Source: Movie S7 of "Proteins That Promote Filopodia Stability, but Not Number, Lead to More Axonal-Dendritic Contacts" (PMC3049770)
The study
The authors express different proteins in cultured rat hippocampal neurons (from embryonic day 18/19) and use timelapse imaging and immunostaining to ask how dendritic filopodia relate to contacts with axons and to synapse formation. They define filopodia as protrusions of 1–10 µm without a visible head, and spines as protrusions with a bulbous head wider than the base.

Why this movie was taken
It shows a living neuron transfected with neuroligin-1 (NLG-1), a postsynaptic cell adhesion molecule; the frames are labelled "NLG". Companion movies show neurons expressing GFP alone (control) or GAP 1–14, a palmitoylated motif of GAP-43. One greyscale fluorescence channel is shown, probably GFP, but the caption does not say whether NLG-1 itself is tagged or a separate GFP fills the cell. No axon marker is identified in this movie. Widefield microscope, 63× oil objective, single focal plane with manual focus control, 37°C; one image per min for about 1 h, with a clock printed in the frames (0 to 57 min). No scale bar is visible in the frames supplied.

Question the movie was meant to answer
How do the filopodia on dendrites of an NLG-1-expressing neuron behave over about an hour?

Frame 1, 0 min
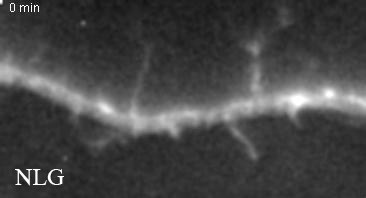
The neuron has extended a population of filopodia from one stretch of dendrite, and at the start they are at different lengths and probably different stages. Dendritic filopodia are known to be built on actin: polymerisation near the membrane pushes them out, while retrograde flow and disassembly pull them back, so they normally come and go within minutes as they sample nearby axons. Neuroligin-1 sits in the postsynaptic membrane, binds presynaptic neurexin and recruits scaffold proteins such as PSD-95. The experiment asks whether filopodia on a neuron expressing it keep moving or settle, as adhesion to axons might make them do.

Here two long processes leave one side of the shaft: one thin and headless, the other thicker, widening into a small irregular or forked end that could be a contact, a branching tip or a beginning head. The opposite side bears a slender, straight filopodium, a short curved one, a stub and a faint, partly defocused process. None has a clear spine head, which suggests an immature dendrite. The brightest spots lie in or against the shaft, one at the base of the curved protrusion; they may be neuroligin clusters if it is tagged, or simply thicker cytoplasm. Axons are unmarked, so contacts cannot be identified, and one frame cannot show motility.

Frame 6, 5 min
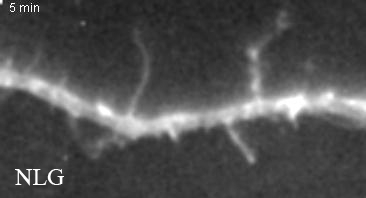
The established filopodia all persist through these five minutes, but they are not rigid: their tips keep remodelling while their bases stay put. The stub is the most active. Between 2 and 4 min it pushes out a fine tip, which has drawn back by 5 min although focus is then sharper, so this looks like a brief actin-driven probe. The straight filopodium on the opposite side swings slightly, and its end splays at 1 min and narrows again. The thin headless filopodium appears to gain a curved distal part from 2 min, but a faint continuation already lies along that path at 0 and 1 min. Sharper focus, rather than growth, probably revealed it, and it then holds its curve.

The thicker process continues past its bright swelling into an angled distal segment, already faintly present at the start, so the swelling is better read as a kink or branch point than as its end. The bright patch at the base of the short curved protrusion spreads into a wedge, suggesting local cytoplasm or membrane protein accumulating there, though refocusing contributes. Refocusing also makes it uncertain whether the fine protrusions now seen farther along the shaft are new.

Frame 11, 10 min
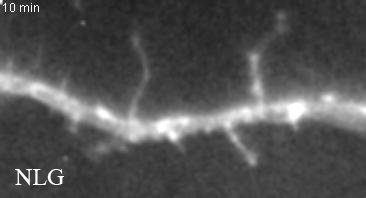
The dendrite mostly holds its filopodia in place while one short protrusion grows and partly withdraws. The stub between the two long headless filopodia again sends out a fine tip, farther than before: it lengthens from 5 to 8 min, then loses about half of that gain by 9 min and holds the rest. Growth over a few minutes fits actin polymerising at the tip, and the quick loss fits retrograde flow or disassembly overtaking it, so this is repeated probing rather than steady outgrowth. By 10 min the shaft at its base has brightened, probably as cytoplasm or membrane protein gathers there.

The straight filopodium's tip broadens at 6 min, narrows and broadens weakly again at 9–10 min, so these are brief changes in tip shape, not a maturing spine head. The long filopodium and the kinked process keep their bases and overall courses, consistent with adhesion but not proof of it, since axons are unmarked.

The wedge beside the short curved protrusion draws back into a compact spot, so its earlier spread was not lasting accumulation. The faint looped process fades, through retraction or defocus.

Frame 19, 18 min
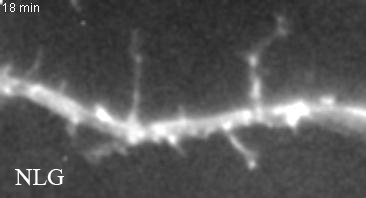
The neuron is keeping its established filopodia while their shafts remodel. The long headless filopodium, deeply bowed at 10 min, straightens unevenly and is almost straight by 18 min. As it does so, its remaining bend, marked by a small bead, travels outward, from about halfway along the shaft at 12 min to about two-thirds of the way to the tip at 18 min. Its base and tip barely move, so it loses slack without clearly retracting. Tension from retrograde actin flow or myosin against an attached tip could remove the slack, and neuroligin–neurexin adhesion could provide the hold. But no partner is visible, and a bend moving toward the tip is not simply carried by rearward flow; rearrangement or stiffening of the actin from the base outward would fit as well.

On the opposite side, the straight filopodium's distal part widens briefly at 14 min, and by 17–18 min its tip is bright and compact, so its tip is still changing rather than stably becoming a spine head. The stub's fine tip neither advances nor withdraws much. A tiny protrusion appears on the shaft by 18 min, perhaps new.

The bright patch spreads along the shaft again, so its shape fluctuates. The faint looped process is clearer again, so its earlier fading was probably defocus, not retraction.

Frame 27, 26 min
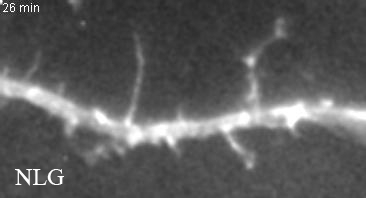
The neuron now makes and loses a whole filopodium within about two minutes while keeping its main ones. Between the stub and the straight filopodium, a nub appears on the shaft at 19 min; by 20 min it has become a thin, straight, headless filopodium about four-fifths as long as its straight neighbour, and by 21 min only a trace remains. Rapid actin assembly followed by collapse would do this, and nothing visible holds it; a swing out of focus is less likely, because its base also vanishes while neighbours stay sharp.

The long headless filopodium, straight at 18–20 min, bends at its bead by 21 min and stays bowed through 26 min, with its tip close to where it was. The straightening was therefore reversible, which weakens my earlier suggestion of sustained pulling against an attached tip; slack could return as actin adds length or tension relaxes. Its foot widens at 22–25 min and narrows again, so even the base is not rigidly fixed.

The straight filopodium's bright tip dims, recovers around 24 min and weakens by 26 min, still without a stable spine head. The stub's fine tip swings and perhaps shortens. The kinked process keeps its path, but from 21 min its foot spreads to one side, and its bright segment near the dendrite fades, probably as membrane and cytoplasm redistribute. The tiny shaft protrusions persist without clearly elongating.

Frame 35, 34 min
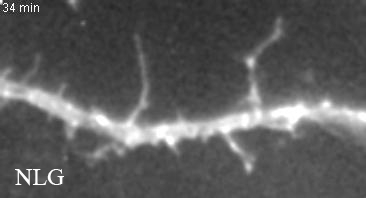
The neuron keeps its filopodia while their actin shafts continue to remodel, most clearly in the long headless filopodium. Its bend, far out along the shaft at 26 min, lies progressively nearer the dendrite, forming a smooth low bow by 30–31 min and a sharp kink close to the base by 33–34 min. The tip and base stay nearly in place. Rearward actin flow could carry a bend this way if the tip is held, but the bend earlier travelled outward along the same shaft, so changing tension or bundling is at least as likely. A tiny side projection at the kink at 33 min is gone a minute later, so it was probably a brief burst of actin growth rather than a branch.

The kinked process curls its end into a hook at 27 min and loses it a minute later. More lastingly, its widened foot opens into two roots by about 31–32 min, with a fine second strand joining the shaft beside the main one, probably through remodelling of branched actin and membrane at the base. The opposite straight filopodium curves briefly at 29 min, then ends in a compact bright tip, still not a stable spine head. The shaft wedge thins to a narrow rim, again showing that its accumulation is reversible.

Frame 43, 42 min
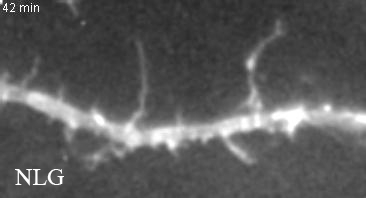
The neuron still keeps all its main filopodia into the last third of the hour, while their tips go on remodelling. The opposite straight filopodium loses its compact bright tip by about 38–39 min, and between 41 and 42 min its end swings sideways, leaving a smooth, headless shaft that is perhaps slightly shorter. The tip accumulation was therefore transient, though it lasted several minutes, as expected if actin and membrane keep turning over without postsynaptic scaffold stabilising a spine head.

The long headless filopodium's kink settles almost at the dendrite, leaving most of the shaft gently curved. Its tip sits slightly nearer the dendrite, so a firmly held tip now looks less likely, though fading focus could hide its end. The kinked process keeps its angled end and bows again beyond its swelling. It also keeps its second root, which is distinct at 42 min, so this two-legged base is lasting for minutes rather than flickering. The stub's fine tip has mostly withdrawn, while the wedge by the short curved protrusion fills again. Without an axon marker, persistence still cannot be credited to neuroligin adhesion.

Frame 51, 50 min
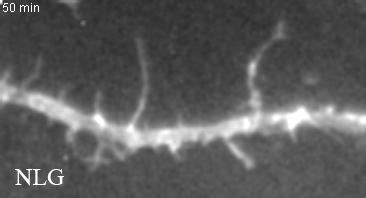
The dendrite can still start new filopodia late in the hour while keeping its established ones. By 50 min a fine, headless protrusion rises from a bright spot on the shaft close to the long headless filopodium. Only a hint of it is visible at 45 and 49 min, so most of its growth takes about a minute, a plausible speed for an actin burst. The spot was already bright, so it may mark a local store of membrane or protein, but one frame cannot show whether the protrusion will last longer than the one that came and went around 20 min.

The long headless filopodium loses its basal kink by 43 min and then holds a smooth bow without further shortening, so the slight tip withdrawal I suggested was not the start of retraction. From 48 min its foot begins to fork, with a faint second leg beside the main one. The kinked process keeps its own second root, although the strand is sometimes faint. Dendritic filopodia are known to contain branched actin, with myosin II enriched at the base (PMC9998662), so a filopodium could broaden and split its foot this way. The opposite straight filopodium bends, reaches out slightly by 46 min and eases back, ending slightly blunt but not clearly headed. Persistence here therefore still coexists with local motility.

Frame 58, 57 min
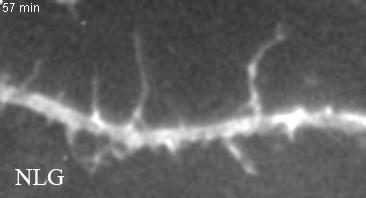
The neuron ends the hour with its established filopodia still in place and the newest one growing. That fine protrusion beside the long headless filopodium survives past its first minute, pauses until about 53 min, lengthens slowly to 56 min and then more clearly by 57 min, staying thin and headless. Continued actin assembly at its tip probably drives this. It has already outlasted the filopodium that collapsed around 20 min, so it was more than a momentary burst.

The opposite straight filopodium loses its blunt end, reaches farther from the shaft by 54–55 min, then eases back slightly, so again no stable spine head forms. The kinked process still stands on two roots, which makes that basal change one of the more lasting ones. The long filopodium comes to resemble it: it kinks near its base, and from 52 min its foot is a clear fork with a bright bead at the junction, perhaps as local membrane and actin remodel.

Over 57 minutes, long-lived filopodia bend and remodel without clearly maturing into spines. Neuroligin adhesion could favour that persistence, but showing it requires counts against GFP controls and an axon marker.

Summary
Dendritic filopodia are known to be driven by actin: assembly at the tip extends them, while myosin-driven rearward flow and disassembly withdraw them (PMC9998662). Neuroligin-1 can link dendritic membrane to axonal neurexin, which could hold a filopodium in place. Over 57 min, this dendrite kept its main filopodia while remodelling them. The long headless filopodium was bowed at 10 min, straight at 18–20 min and bowed again from 21 min, and its bend then moved towards its base by 34 min. The kinked process widened its foot from 21 min, opened it into two roots by about 32 min and kept them to the end. The straight filopodium on the opposite side swung and gained and lost bright tips without forming a stable spine head.

Shorter-lived protrusions turned over quickly. One whole filopodium appeared at 19–20 min and was gone by 21 min. The stub repeatedly pushed out a fine tip, reaching farthest at 8 min, and had mostly lost it by 42 min. Another filopodium emerged by 50 min and was still growing at 57 min. The dendrite therefore combined long-lived filopodia with brief probing, probably powered by actin turnover.

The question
The movie answers the question clearly for this short stretch of dendrite: the long filopodia are persistent but not rigid. The same long, kinked and straight filopodia can be followed through 0, 10, 26, 42 and 57 min, changing shape without disappearing. Turnover is seen in new or small protrusions: the two-minute filopodium at 20 min, the stub's tip at 8 versus 42 min, and the new filopodium at 57 min. None clearly becomes a spine.

Whether neuroligin-1 causes this persistence is not answered. In the companion GFP movie several filopodia also last the hour, although one long process shortens sharply between 16 and 20 min, so persistence alone does not distinguish neuroligin. The GAP 1–14 movie shows small protrusions coming and going. A comparison needs counts from more neurons and an axon marker. Changing focus also makes faint protrusions unreliable to count.

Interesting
First, two filopodia born on the same dendrite had different fates. The one at 20 min reached about four-fifths of its straight neighbour's length and collapsed within a minute; the one at 50 min survived and grew from a shaft spot already bright at 0 min. The spot could be a prepared site holding actin regulators or neuroligin, or just thicker cytoplasm. I am confident of both events, unsure of the cause. Imaging tagged neuroligin with an actin marker and labelled axons, across many births, would test it.

Second, both long processes came to stand on two-legged bases: the kinked one from about 32 min and the headless one from 48 min, clearly by 52 min. Branched actin and myosin II at the base could reshape the foot this way, or a second fine protrusion could fuse with it. Confidence is good for the shape, low for the mechanism; imaging Arp2/3 and myosin II with a membrane marker would help.

Third, the long filopodium's bend moves both ways, outward between 12 and 18 min and back towards the dendrite between 26 and 34 min, while its tip stays nearly in place. Rearward actin flow alone would not carry it outward, so changing tension or bundling is a better guess; confidence is moderate for the movement, low for the mechanism. Actin speckle imaging and myosin inhibition could distinguish them.

